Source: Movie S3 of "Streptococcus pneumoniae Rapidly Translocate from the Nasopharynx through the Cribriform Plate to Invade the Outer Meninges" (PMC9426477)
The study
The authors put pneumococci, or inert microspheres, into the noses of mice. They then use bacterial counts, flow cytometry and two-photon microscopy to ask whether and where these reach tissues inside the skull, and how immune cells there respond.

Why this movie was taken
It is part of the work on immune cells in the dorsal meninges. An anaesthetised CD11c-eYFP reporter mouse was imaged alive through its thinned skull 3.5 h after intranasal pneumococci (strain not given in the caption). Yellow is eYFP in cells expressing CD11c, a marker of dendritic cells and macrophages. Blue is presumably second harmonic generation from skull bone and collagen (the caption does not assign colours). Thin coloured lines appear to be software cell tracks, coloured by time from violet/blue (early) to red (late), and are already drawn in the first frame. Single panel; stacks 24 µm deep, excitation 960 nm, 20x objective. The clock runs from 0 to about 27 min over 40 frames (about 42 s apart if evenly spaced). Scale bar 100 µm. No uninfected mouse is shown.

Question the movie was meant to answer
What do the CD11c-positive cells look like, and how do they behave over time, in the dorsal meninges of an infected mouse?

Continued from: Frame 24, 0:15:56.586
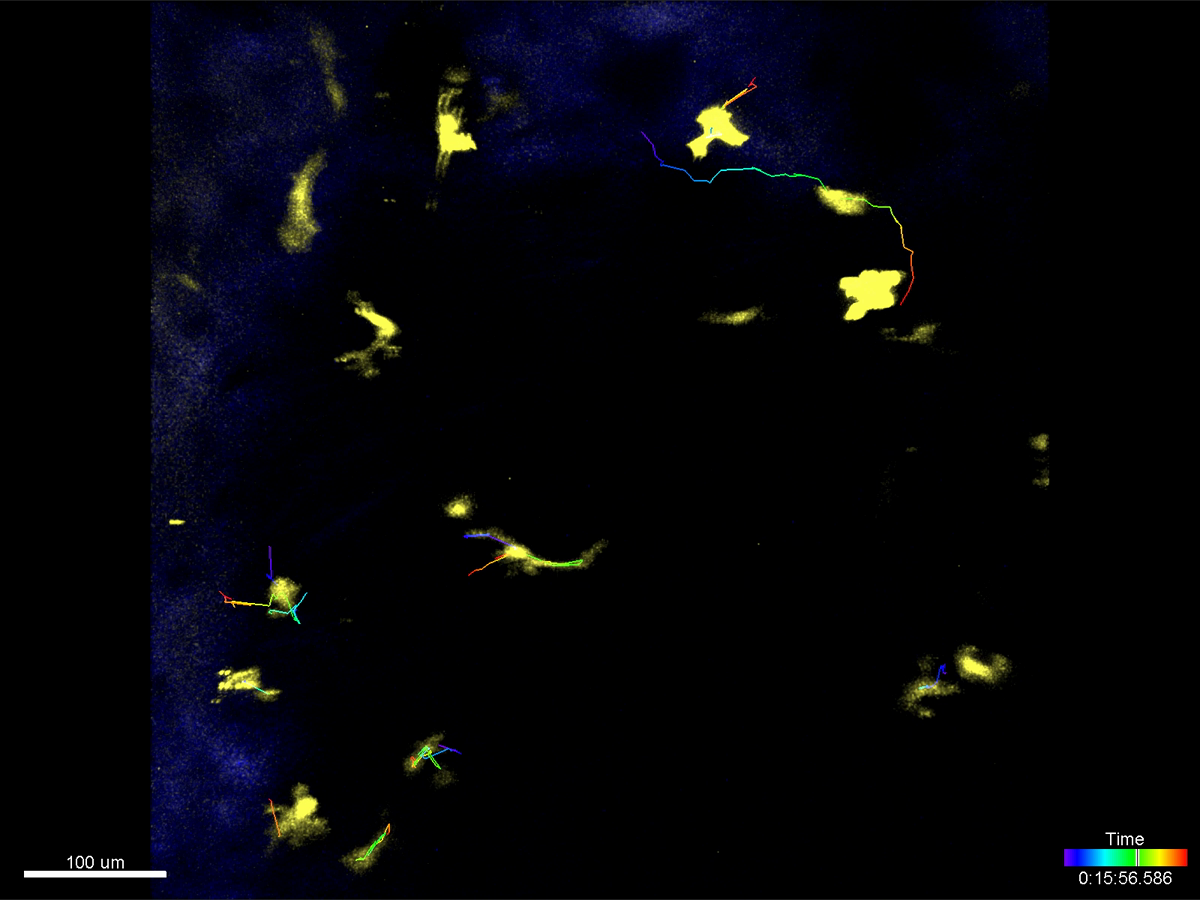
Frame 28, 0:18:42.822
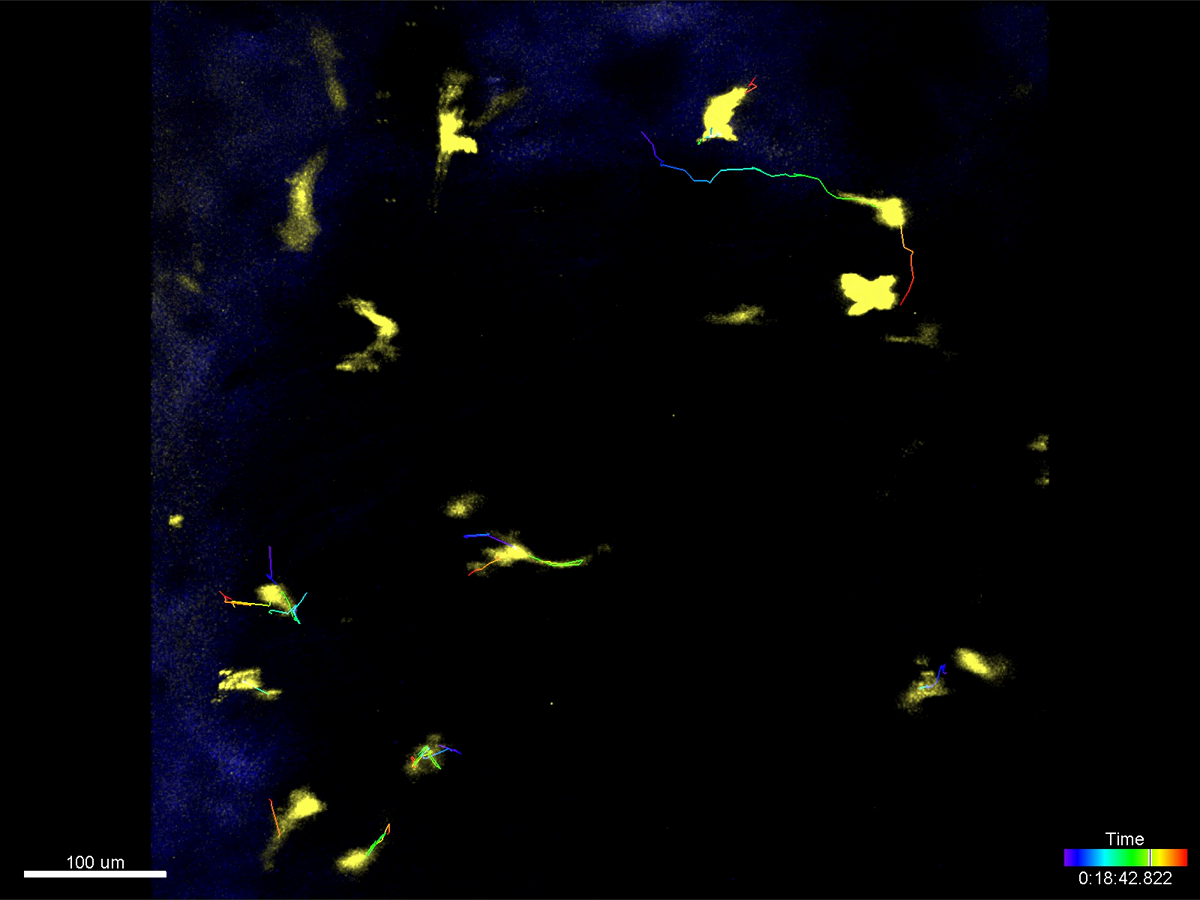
The long-track CD11c-positive cell keeps crawling as its route turns toward the lobed bright body. Its front advances about 30 µm (roughly 10 µm/min), while its rear lags, drawing out a thin tail. The tail probably marks slow detachment behind an actin-driven front. At the bend a side bulge appears and vanishes within about 40 s, perhaps a competing protrusion, before the bulk swings along the turn.

The flattened bright body withdraws two lower lobes while its upper end pushes about 15–20 µm into the bone-margin area, shifting its centre about 12 µm: it makes a short move as well as reshaping. The lobed body fills and reopens its clefts in place.

The dim gliding cell meets its tracked neighbour by about 16:38, and their signals soon merge into one outline. This is a possible cell–cell contact, though overlap in depth could look the same. Near the lower margin, another tracked cell gathers into a compact body as its peak signal more than doubles, through compaction, rising into the imaged depth, or both.

The bone-margin crawler shifts its bulk about 5–8 µm toward the bone with a short tail behind. The central cell shortens its long arm late in the interval as opposite arms remodel, and the crescent-shaped cell straightens, so both mainly reshape in place.

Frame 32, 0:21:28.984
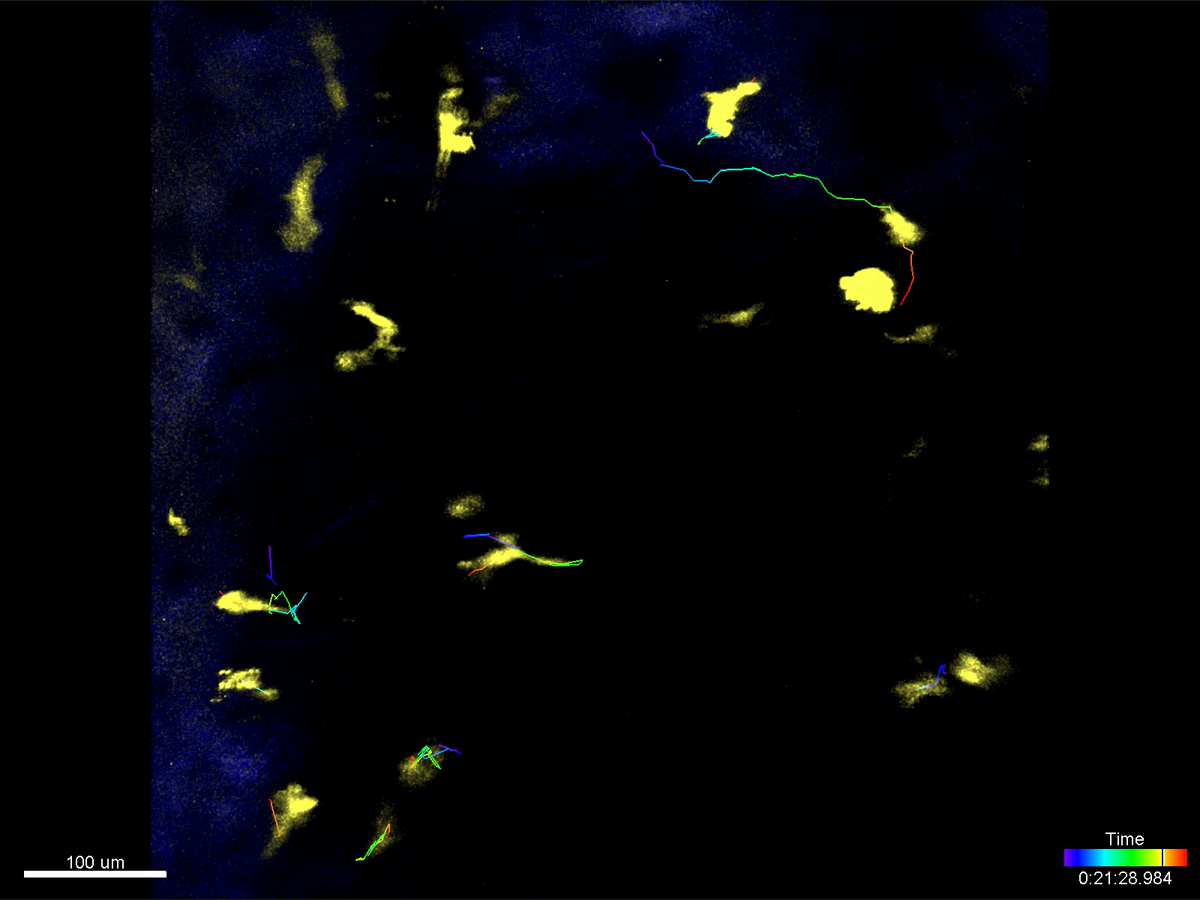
The crawling CD11c-positive cells trade roles: the bone-margin crawler starts a new bout as the long-track cell slows. The bone-margin crawler first rounds up for about 40 s, then pushes its front almost 30 µm toward the bone at roughly 13 µm/min. Its bulk follows, while its rear stays near the starting point as a thin tail, leaving the cell about 50 µm long. This time repolarisation produced real travel, probably because one actin-driven front dominated while the rear stayed attached.

The long-track cell advances only about 13 µm (5 µm/min) while drawing in most of its long tail, so rear contraction is catching up with the earlier front. The lobed body fills its clefts and rounds up in place, while the flattened body extends an upper arm.

A tracked cell farther along the bone margin moves some 25 µm along its path and dims, perhaps by leaving the imaged depth. The central cell lengthens an arm from its fixed body, continuing local sampling.

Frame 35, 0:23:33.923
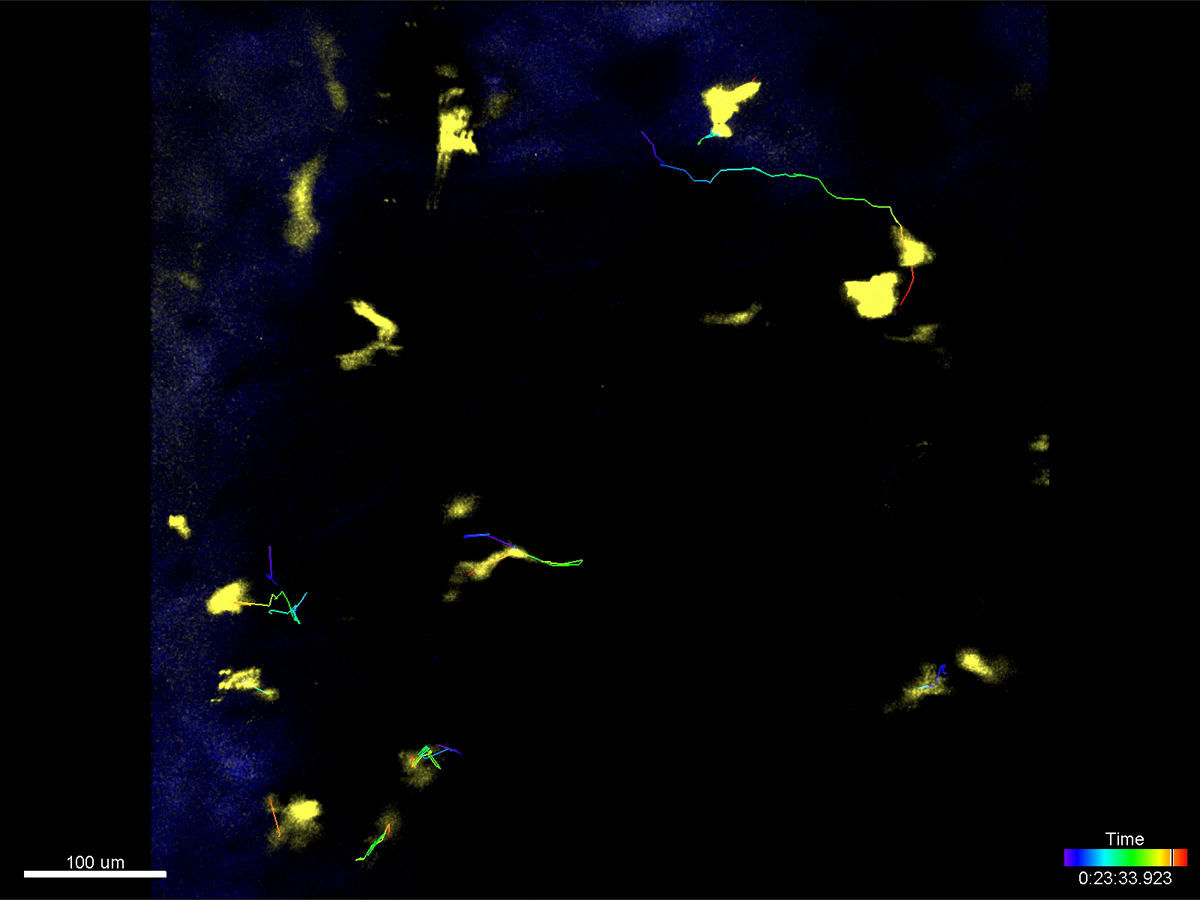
The two main CD11c-positive crawlers are now in opposite phases of the crawling cycle. The bone-margin crawler finishes its bout: it gathers its thin tail into a compact oval, so the rear comes forward about 25 µm while the front gains less than 10 µm. This fits late rear detachment and myosin-driven contraction after the earlier front advance.

The long-track cell recovers to about 8 µm/min and becomes a wedge, with a broad front toward the lobed bright body and a tapered rear. The lobed body reopens its clefts in place and raises a corner toward the crawler. Only a narrow gap remains, but the lobed body has remodelled throughout, so this may not be a response, and contact within the 24 µm depth is unproven.

The central cell withdraws most of its long arm while its opposite end extends about 20 µm and its bulk shifts that way. My "fixed body" was therefore too strict: sampling can include small body shifts.

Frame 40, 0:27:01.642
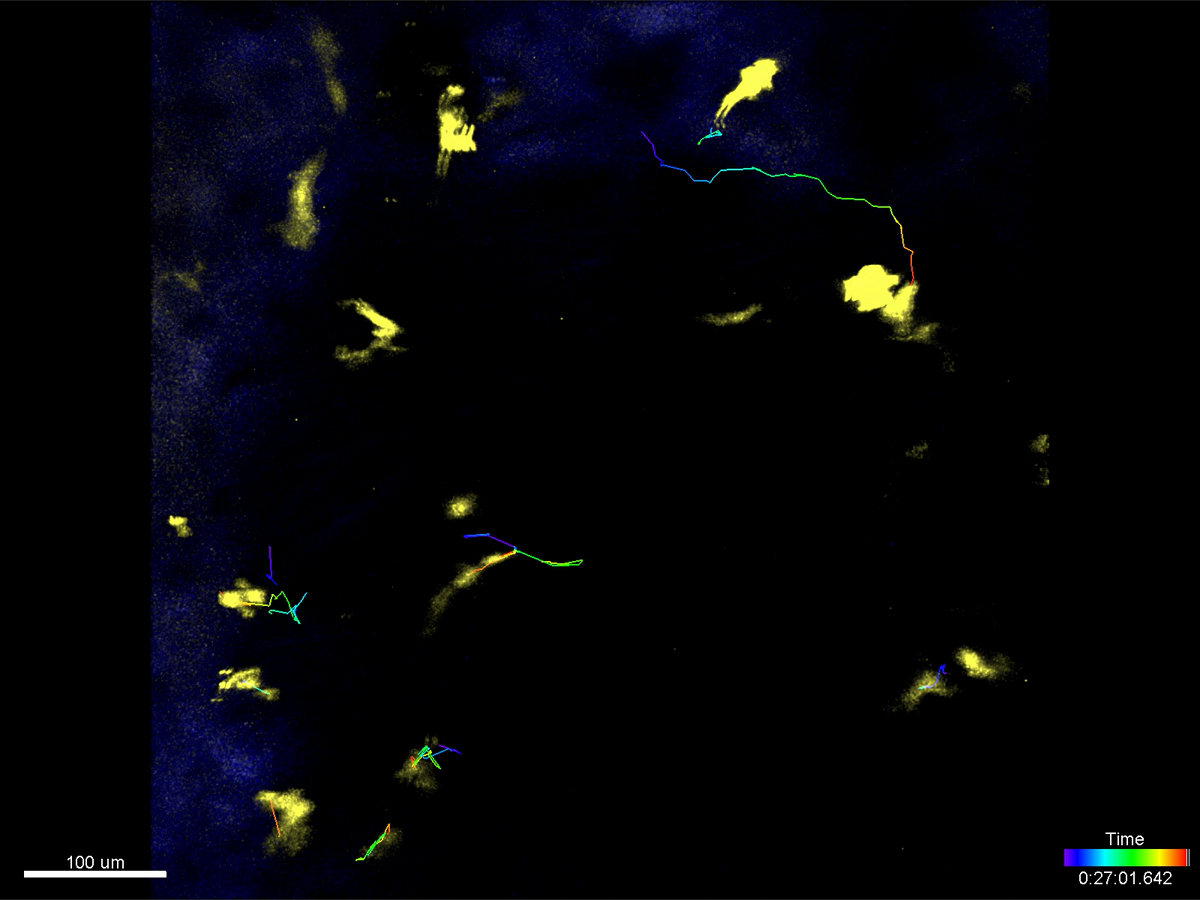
The long-track CD11c-positive cell reaches the lobed bright body and slides along its flank, advancing about 40 µm at roughly 12 µm/min. Their signals first meet within about 40 s, as a corner of the lobed body bulges toward the crawler; the edges then partly separate and meet again in the last minute or so. Any contact has therefore not halted the crawler, whose dim tapered tip passes beyond the lobed body and ends against the dim cell beside it; overlap in depth remains possible. The lobed body rounds up and bulges again in place, which resembles its earlier remodelling.

The flattened bright body now migrates: it pinches and frees its lower end, and its bulk moves roughly 20 µm into the bone-margin area, trailing thin strands. These may be retraction fibres, left where adhesions release slowly as myosin pulls in the rear. The doubled look is uncertain, because a motionless cell nearby shows similar paired strands from tissue movement during scanning.

The bone-margin crawler extends a short arm, then splits into several blunt lobes and turns back about 13 µm. The central cell stretches its lower end about 30 µm and dims. The bent cell and most margin cells remain in place. Without an uninfected mouse, this mix of surveillance and crawling cannot be attributed to pneumococci; in other work, CD11c-eYFP cells in uninfected meninges also constantly extended and withdrew processes (PMC4400075).

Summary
CD11c-positive cells, dendritic cells and macrophages, probably survey the meninges in two ways: stationary cells sample with moving processes, while others crawl. Most of the roughly twenty cells stayed local for 27 min. The central branched cell extended and withdrew arms within about a minute, ending stretched along a new direction.

The long-track cell crawled about 280 µm, averaging 10 µm/min. It slowed by 5:33 while competing protrusions formed, peaked near 17 µm/min around 15:57, slowed again by 21:29, first met the lobed bright body at about 24:15 and kept sliding past it. Its alternating front advance and rear retraction fit actin-driven protrusion with myosin contraction. The bone-margin crawler moved in bouts, rounding up and reversing between them. It ended only about 35 µm from its start.

The two bright bodies diverged: the lobed one remodelled in place, while the other lengthened, changed ends repeatedly, then moved toward the bone after about 16 min. Its net shift was roughly 45 µm. A dim gliding cell also met its neighbour by about 16:38 and their signals stayed merged.

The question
The movie answers this partly. It shows clearly that the cells vary in shape (elongated, bent, branched, compact) and behaviour. Frames 0:00, 9:00, 14:33, 18:43 and 27:02 follow the long-distance crawler, while the bent cell holds position and the central cell reshapes. The late move of a bright body appears between 18:43 and 27:02.

It does not show whether pneumococci cause any of this. Bacteria are invisible, and the paper's uninfected movie uses another reporter (LysM-eGFP), so it is no control for these cells. In other work, CD11c-eYFP cells in uninfected meninges constantly extended and withdrew processes (PMC4400075), so the probing need not mean infection. Skull thinning or laser exposure could also activate cells. CD11c alone does not separate dendritic cells from macrophages, and one animal over 27 min cannot show how typical the behaviour is.

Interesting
1. The long-track cell followed a smooth, curved route with few reversals, unlike the bone-margin crawler. In microchannels, immature dendritic cells move slowly and turn often, while mature ones are faster and more persistent (4.8 versus 8.4 µm/min; PMC8487646), so the two crawlers might differ in maturation. Alternatively a vessel, fibre or chemical gradient guides one of them. The path is clear; both explanations are guesses. Labelling vessels, collagen and maturation markers, and blocking CCR7, would test them.

2. The flattened bright body switched from reshaping in place to migrating, leaving thin strands by 27:02. These may be retraction fibres, suggesting that adhesion release limits its movement. I am confident of the switch but not of the strands, because a motionless cell nearby shows similar doubled strands from movement during scanning. Higher-resolution imaging with integrin or myosin inhibition would test it.

3. CD11c-positive signals appeared where little or none was visible at first. A small body at the bone margin flickered from about 5 min, persisted from about 7 min and was larger by the end. A cell near the lower margin moved in as a faint patch, brightened by 18:43, then dimmed. Movement through the depth is the simplest reading: the long-track cell's own signal rose at least threefold between about 7:37 and 11:46, too fast for new eYFP. Entry from bone is possible but very uncertain. Deeper stacks and photoconverting skull-marrow cells would distinguish these.

